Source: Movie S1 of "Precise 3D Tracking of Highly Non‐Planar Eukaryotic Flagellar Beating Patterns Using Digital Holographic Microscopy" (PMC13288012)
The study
The authors develop holoV3C, a label-free method that reconstructs phase and amplitude z-stacks from single holograms and locates points along a flagellum in x, y and z. They test it on mouse sperm and on a protist.

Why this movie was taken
It is the mouse sperm test. One sperm from the cauda epididymis of a B6.CD45.1 male, unlabelled, its body stuck to the glass slide, was recorded at about 10 volumes per second. Left: phase reconstruction at one z plane (grey) after subtraction of the time-averaged background; red marks the x, y points the algorithm assigned to the flagellum. Scale bar 20 µm. Centre and right (views A and B): the reconstructed flagellum in red from two viewing angles, axes in µm; z has a different scale from x and y, with negative values at the top. The thinner, darker red line on the floor appears to be its xy projection (not stated). Clock at top left, 0 ms to 2.82 s; playback slowed 2×.

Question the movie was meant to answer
What shape does the flagellum take in three dimensions, and how does it change over time?

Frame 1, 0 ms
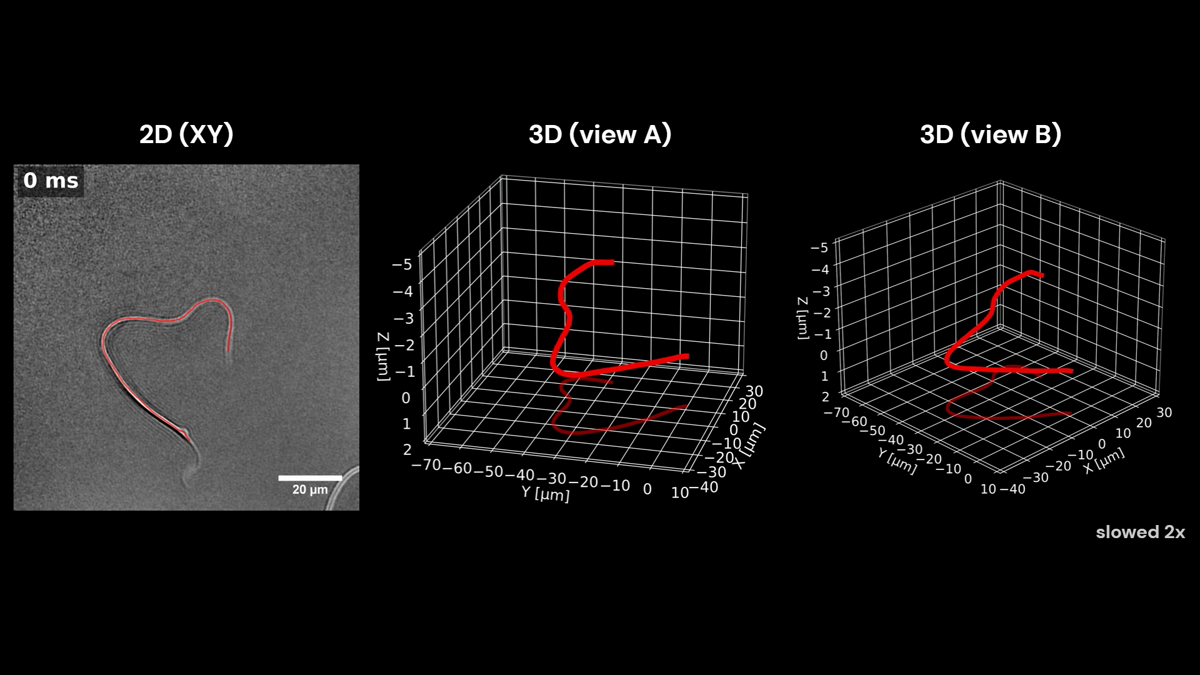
This mouse sperm is held in place by its body, so its flagellum bends without carrying the cell forward. The flagellum is built on a 9+2 axoneme: dynein motors use ATP to slide neighbouring microtubule doublets, and structural linkages turn that sliding into bends. In beating sperm, alternating bends normally travel toward the tip. Outer dense fibres stiffen the shaft, particularly the midpiece, where the mitochondrial sheath also lies; the principal piece beyond has a fibrous sheath and tapers. The experiment asks how far these bends leave a single plane, which ordinary 2D tracking cannot resolve.

The flagellum now carries several bends. The trace starts roughly 10 µm beyond the head, so the untraced curve is probably midpiece; a small bulge near its start may be a residual cytoplasmic droplet. A gently curved proximal stretch leads into a broad bend, a shallow bend of opposite sense, then a tight distal hook. The broad bend is concave on the side to which the faint head's hook probably points, and the untraced midpiece on the other. This alternation fits bend waves along an active axoneme, but one frame cannot show propagation. The proximal part stays near z = 0, while the distal part sits roughly 3 µm away, so the shape is non-planar or its plane is tilted. That departure is small beside the roughly 100 µm traced length; the stretched z axis exaggerates it. Attachment to the glass probably constrains the proximal end.

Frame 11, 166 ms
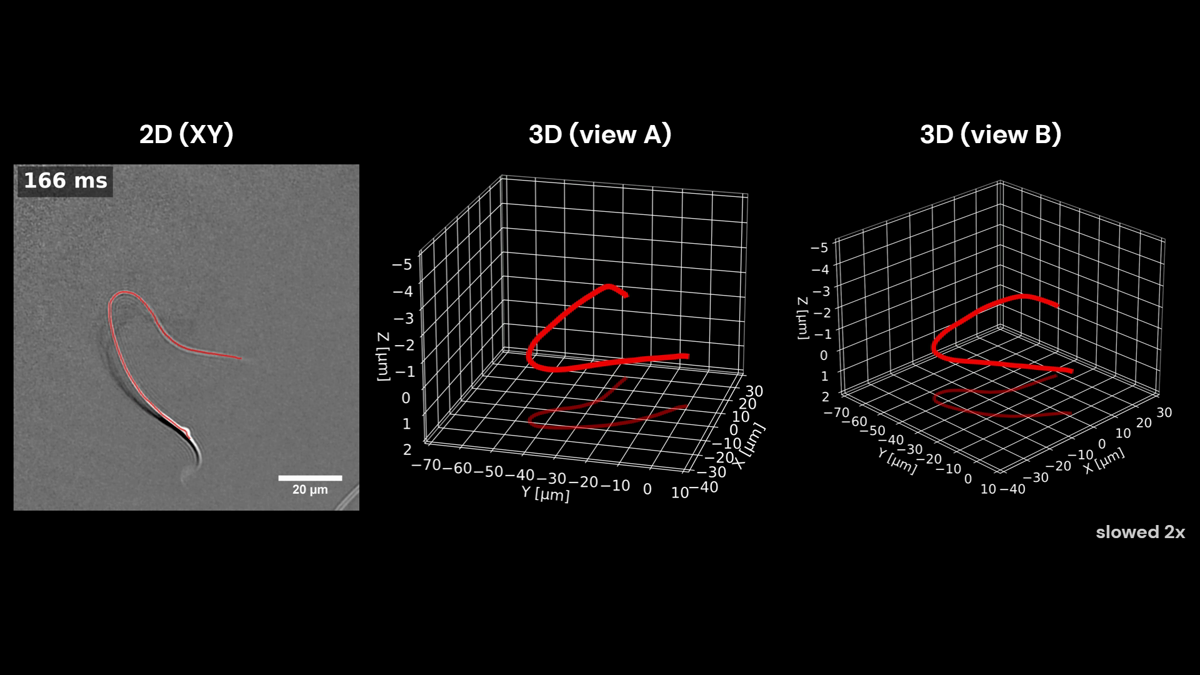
The flagellum has moved through its beat unevenly: its shape barely changed in the first 83 ms, then reorganised in the next 83 ms. The broad bend now sits roughly 10 µm farther from the head along the shaft, the opposite bend behind the tip has also shifted outward, and the distal hook is gone, leaving a nearly straight end. This fits bends travelling toward the tip and the hook running off it, as expected when dynein activity switches between opposing doublet sets along the axoneme. At about 10 volumes per second, however, fast intermediate shapes would be missed. A perfectly regular beat should not give one still step and one large one, so this beat probably paused or is irregular.

The proximal shaft swings while the head stays put, so attachment does not hold it rigid. The tip has also come about 1.5 µm closer in z to the proximal plane, so the out-of-plane shape changes during the beat, rather than reflecting only a fixed tilt.

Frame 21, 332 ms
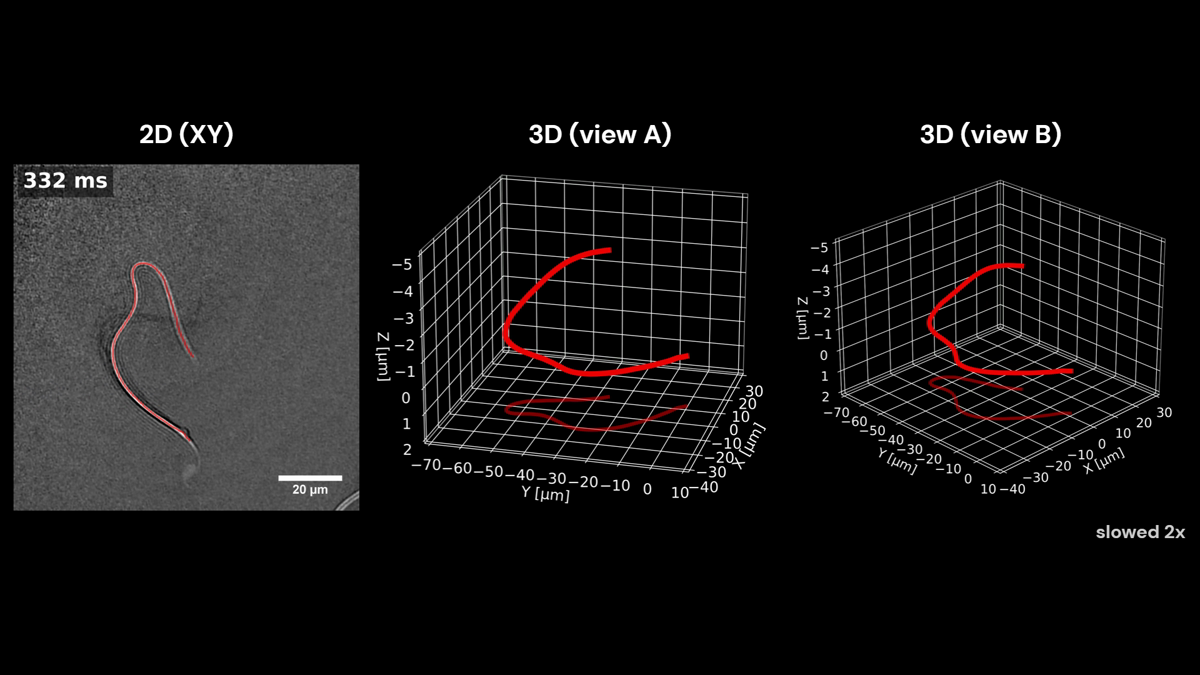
The flagellum has switched part of its shaft to the opposite bending direction. Through 249 ms its outline hardly changed; by 332 ms a reverse bend separates a proximal bend from a tighter hairpin, and the distal end swings back toward the head. The hairpin lies about 12 µm farther along the shaft than the previous broad bend, so it may be that bend moved tipward, but a missed beat could also have supplied it. The reverse bend probably marks dynein activity passing to the opposing doublets; its origin was not captured.

The proximal shaft stays near z = 0, while the distal flagellum climbs to about 3.5 µm from it at the tip. That tip had already shifted almost 1 µm in z by 249 ms with little xy change, so the earlier tip approach may be endpoint error on the thin, faint tip. The repeated still-then-large pattern also weakens my inference of a pausing beat: unevenly spaced recordings could produce it.

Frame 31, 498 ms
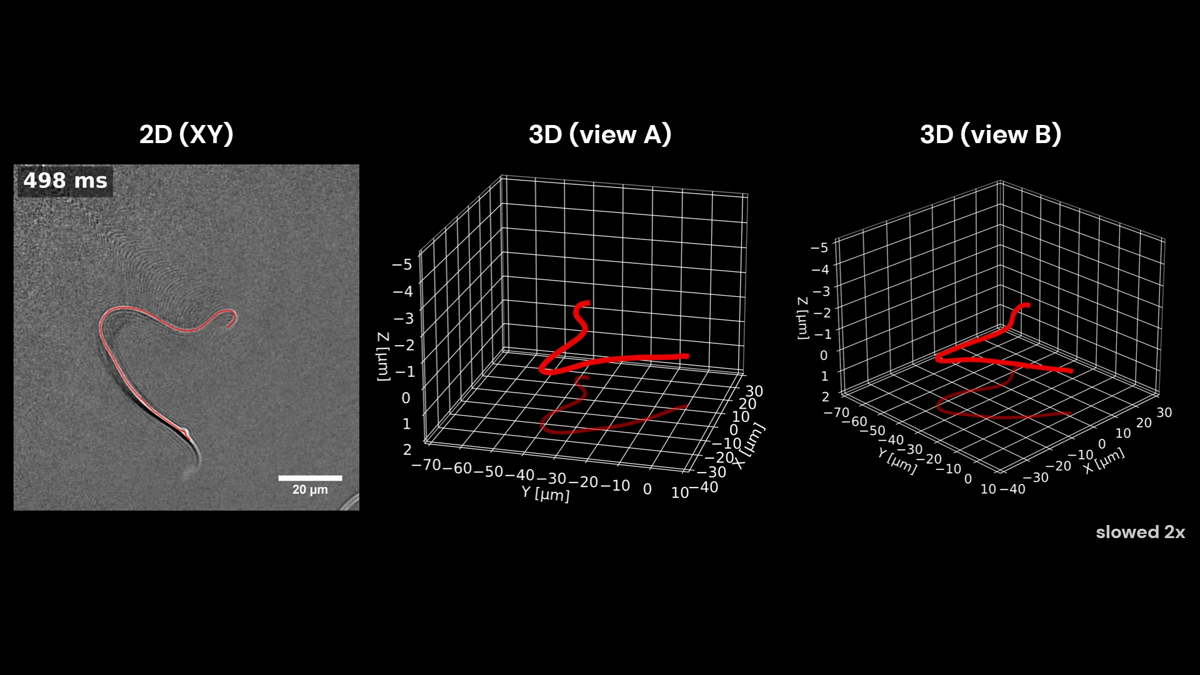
The flagellum has carried its bends toward the tip and returned to a shape like that at the start: broad bend, opposite bend, hooked end. It barely changed until 415 ms; by 498 ms the reverse bend and hairpin lie roughly 20-25 µm farther along the shaft, so the hairpin has probably become the tip hook, while the former proximal bend has tightened into the broad bend. This keeps the order of bend senses and supports base-to-tip propagation. The apparent cycle is about 0.5 s, but with effectively one new shape per 166 ms, a faster beat could be aliased into it.

The distal shaft has also flattened, with the tip now about 1 µm from the proximal plane in z instead of 3.5 µm. As the proximal part stays near z = 0, this probably reflects changing distal torsion or out-of-plane bending, although the z value at the faint tip is uncertain. A third still-then-large step makes uneven recording times likelier than repeated pauses.

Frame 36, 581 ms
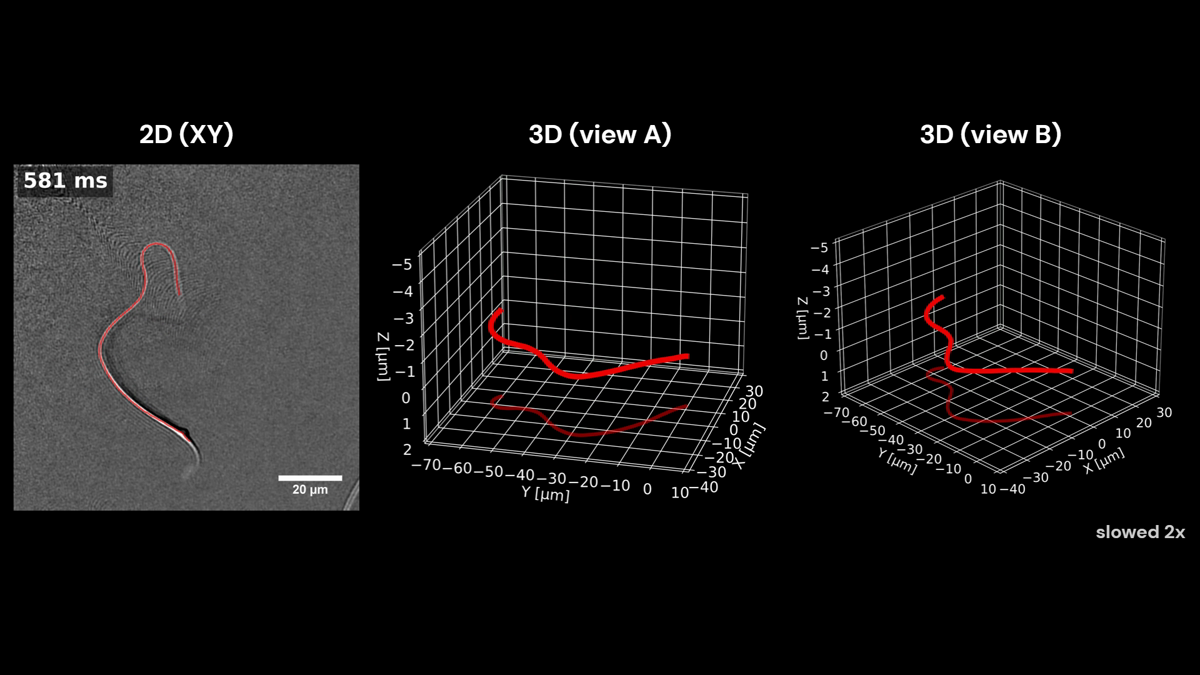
The flagellum has swung its distal half across and now carries a gentler proximal bend, a reverse bend and a broad distal hairpin whose end points back toward the head. Their senses run in the same order as at 498 ms, but each lies roughly 10 µm nearer the head. The waves probably did not run backward: the former broad bend could have travelled about 30 µm tipward to become the hairpin, with newly formed bends behind it as dynein activity alternated between opposing doublets. That would be faster than the earlier estimate, and the transition was not captured.

This weakens my 0.5 s cycle, since a repeat should have moved the bends as they moved after 0 ms. It also breaks the still-then-large alternation.

The shaft climbs gradually to about 1.5 µm in z at the tip, against 3.5 µm at 332 ms, when a similar bend sequence was present. Out-of-plane displacement therefore may vary between similar planar shapes, although tip error could contribute.

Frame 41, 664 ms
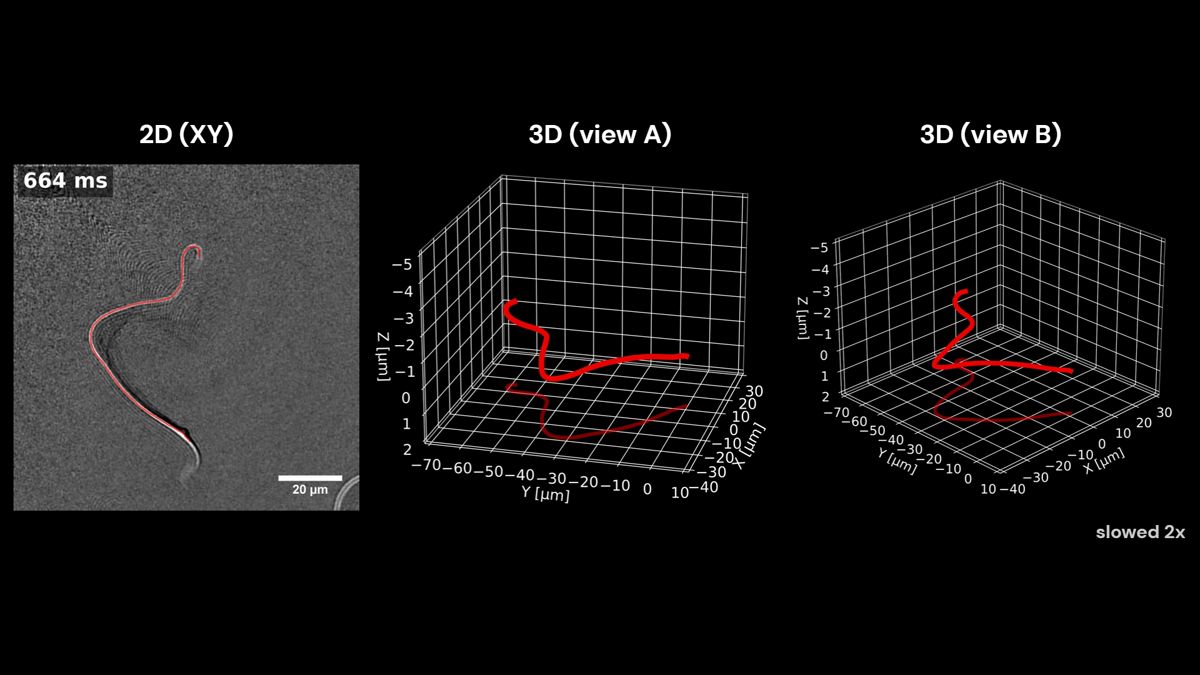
The flagellum has carried its existing bends toward the tip, and this is the clearest step of propagation so far because each bend can be matched across the interval. The reverse bend and distal hairpin each moved roughly 10-15 µm outward. The hairpin's free arm shortened to a small hook, consistent with the wave running out of shaft. The proximal bend advanced only about 7 µm but sharpened, probably because sliding on one side of the axoneme continued to build its curvature while resistance from the dense fibres and the stuck body slowed its advance.

The bends are again near their 498 ms positions. If the 30 µm jump I proposed at 581 ms was real, they covered about one wavelength, some 43 µm, in 166 ms, or roughly 6 Hz. The two 83 ms steps would then be about 0.7 and 0.3 of a wavelength instead of two equal halves, so this rate stays tentative unless recording times are uneven.

The tip stays about 1.5 µm from the proximal plane, so this in-plane advance came with little change in overall out-of-plane displacement.

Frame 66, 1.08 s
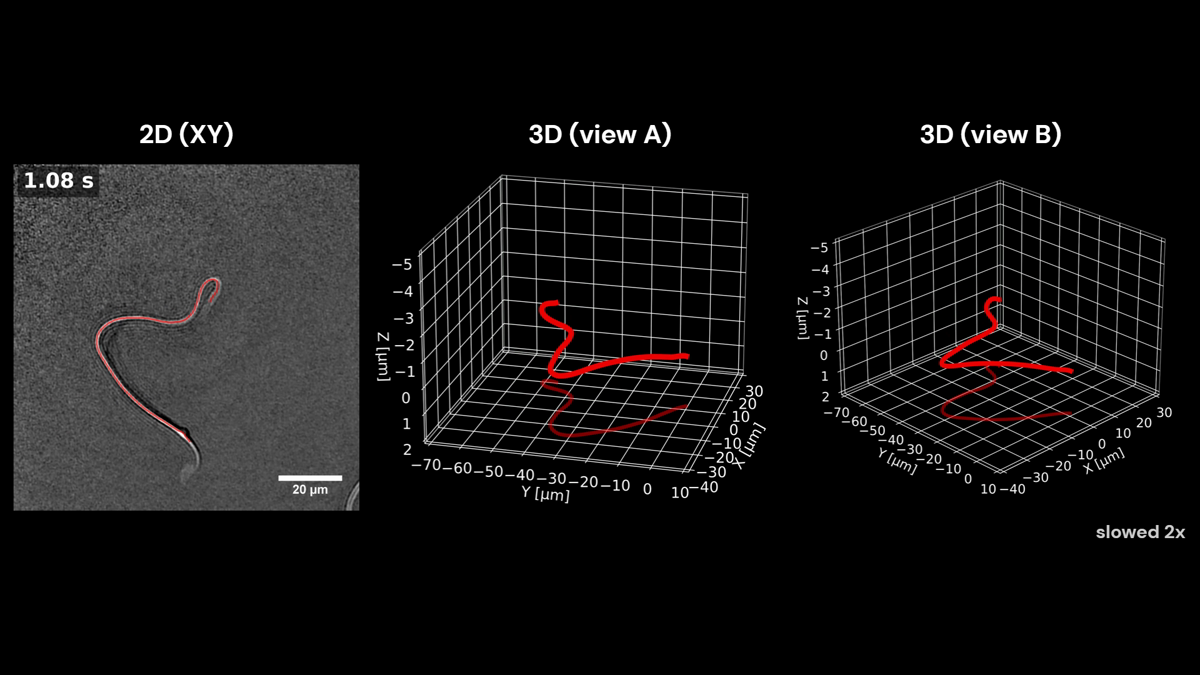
The flagellum has kept one sequence of bends for about 0.4 s: a bend in the proximal half, a reverse bend and a distal hairpin. The shaft nearest the head hardly shifts, while the hairpin's free arm goes from roughly 5 µm to 14 µm by 830 ms, then shortens to about 8 µm as the hairpin narrows and moves tipward.

That setback near 830 ms is probably not a backward wave. A new hairpin could have replaced the old one between records. From 830 to 996 ms three records in a row are nearly alike, and this argues against my tentative 6 Hz: an evenly sampled 6 Hz beat would turn the bends to the opposite sense every 83 ms, and they kept their sense. A slowed beat, with dyneins holding one bending pattern, fits better, although a beat close to the 12 per second recording rate would look the same. Mouse sperm have been measured at about 3-9 Hz depending on medium [PMC4354980, PMC8159377], which makes that match less likely. My 0.5 s cycle now has little support.

The tip's z offset falls from about 1.5 to 0.7 µm, then recovers to 1.2 µm. Much of this may be error, since it shifts about 0.3 µm with almost no change in xy.

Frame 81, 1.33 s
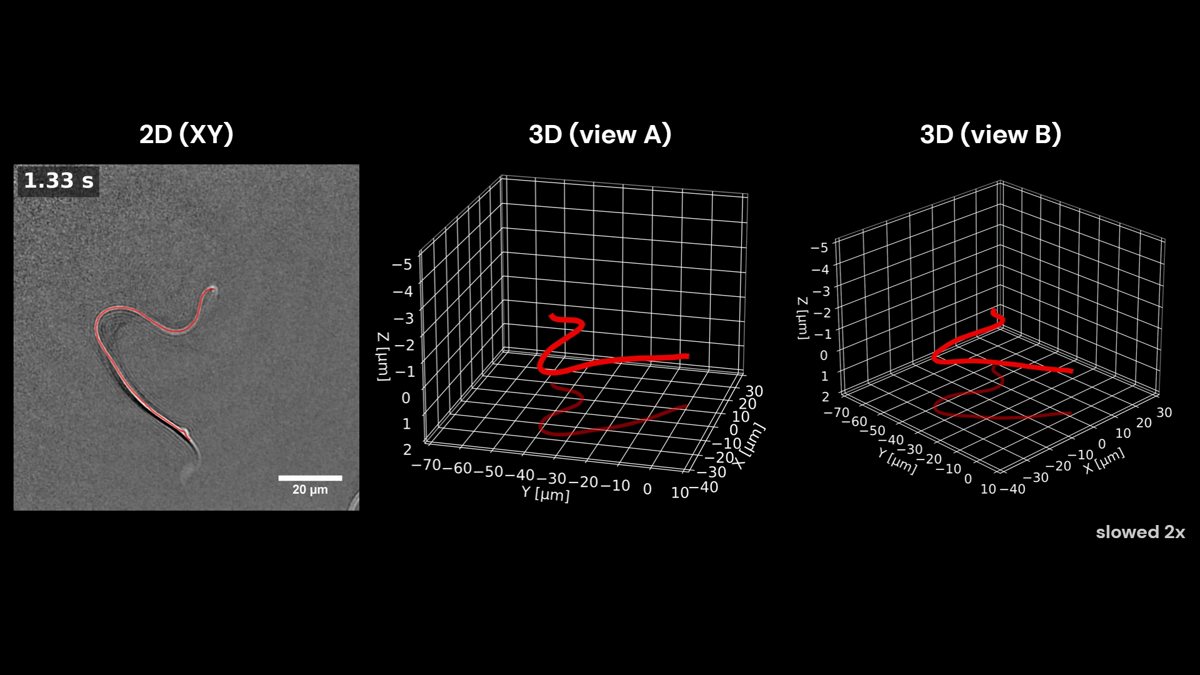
The flagellum is running its distal hairpin off the tip while the bends behind it follow. The hairpin's free arm shortens from about 8 µm to a stub of 1-3 µm; the phase image shows a faint tip just beyond the trace, so the traced end is slightly short. The proximal bend moves roughly 4-5 µm tipward, the reverse bend deepens, and the shaft behind the proximal bend straightens, perhaps as sliding there begins to change direction. Most of this happens after 1.16 s, with the largest step last.

From 830 ms all three bends have crept steadily tipward, by about 7-10 µm in 0.5 s, as a single slow wave would do. Because the two inner bends creep along with the hook, this is not just a short trace at the tip. It adds to the case for a slowed beat, although a fast beat sampled near one phase could also appear to creep.

The tip's z offset drops by about 0.5 µm, to under 1 µm. The distal shaft may have flattened, but losing the last traced stretch could contribute. The proximal shaft stays near z = 0.

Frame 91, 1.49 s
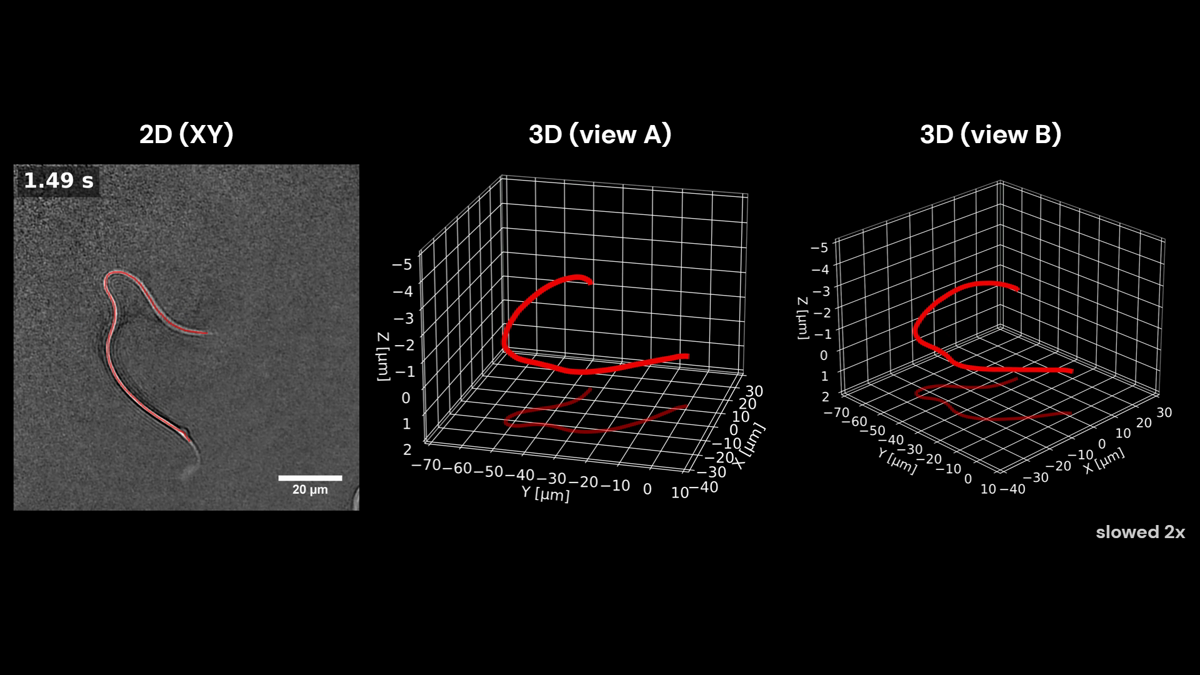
The flagellum has started a new half-beat behind its old bends. From 1.33 to 1.41 s the outline barely changed; by 1.49 s the former proximal bend has apparently moved about 14 µm tipward and tightened into a hairpin, the old reverse bend has moved about 13 µm into the distal shaft, and the tip hook has run off. A fresh reverse bend lies in mid-shaft, about 15 µm tipward of the stretch that had straightened and begun to curve very slightly the other way by 1.41 s. That stretch was probably its start, so the whole train may have advanced together by roughly a third of a wavelength, with dynein activity passing to the opposing doublets behind the old bends. A gentler proximal bend follows it. This sudden step weakens my slow-wave reading: either the axoneme stalled and then released, or sampling hid faster beats.

The shaft now leaves the proximal plane progressively, reaching about 3 µm in z along the distal arm before falling back slightly at the tip. A similar planar shape at 332 ms also rose strongly, so out-of-plane bending may be linked to this beat phase. The smaller tip drop to near z = 0 at 1.41 s could be tracking error.

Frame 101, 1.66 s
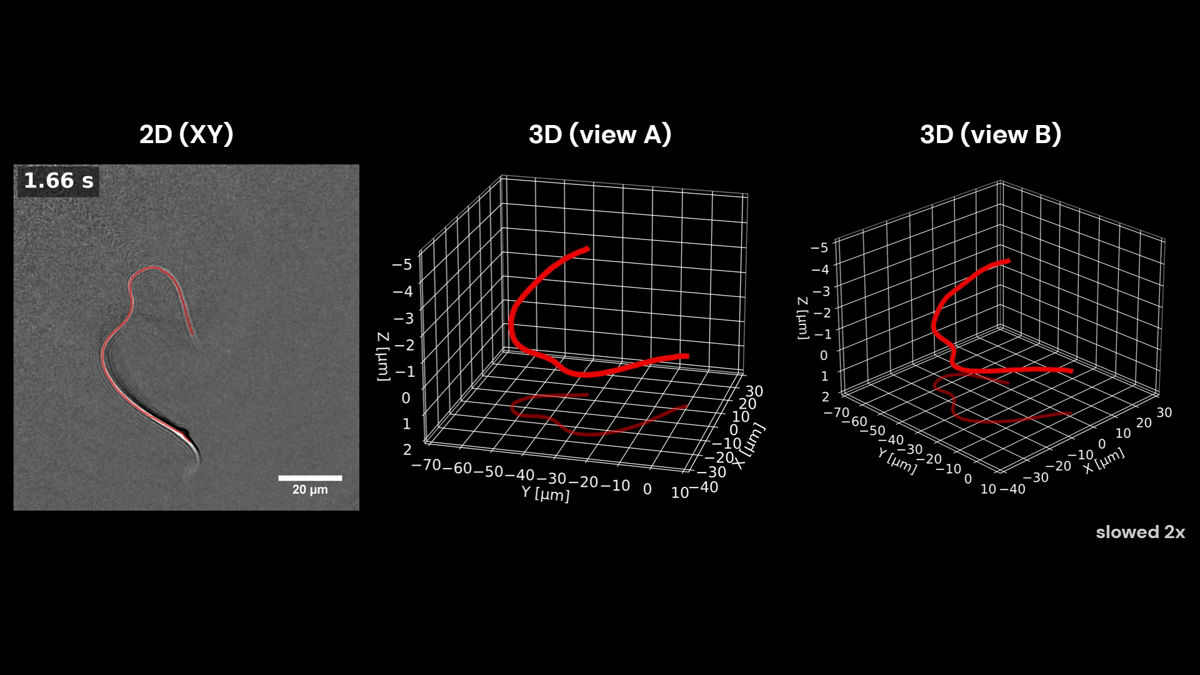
The flagellum has carried its new bends toward the tip while building curvature behind them. It hardly changed until 1.58 s; by 1.66 s the hairpin lies about 8 µm farther along the shaft and the reverse bend about 4 µm farther. The hairpin has opened into a broad arch, and the opposite bend beyond it has largely run out, leaving a straight arm. The proximal bend moves only about 3 µm but its turn grows from roughly 70 to 100 degrees, probably because sliding keeps building the bend before it moves off, as at 664 ms. This step is well below the previous one, so wave speed still cannot be read reliably.

The distal shaft now rises progressively to nearly 4 µm from the proximal plane, about as at 332 ms. The whole arm takes part, so endpoint error alone is unlikely. Distal twist or out-of-plane bending probably increased. However, the roughly similar planar shape at 581 ms reached only about 1.5 µm, so my suggested link between z displacement and beat phase is not strict.

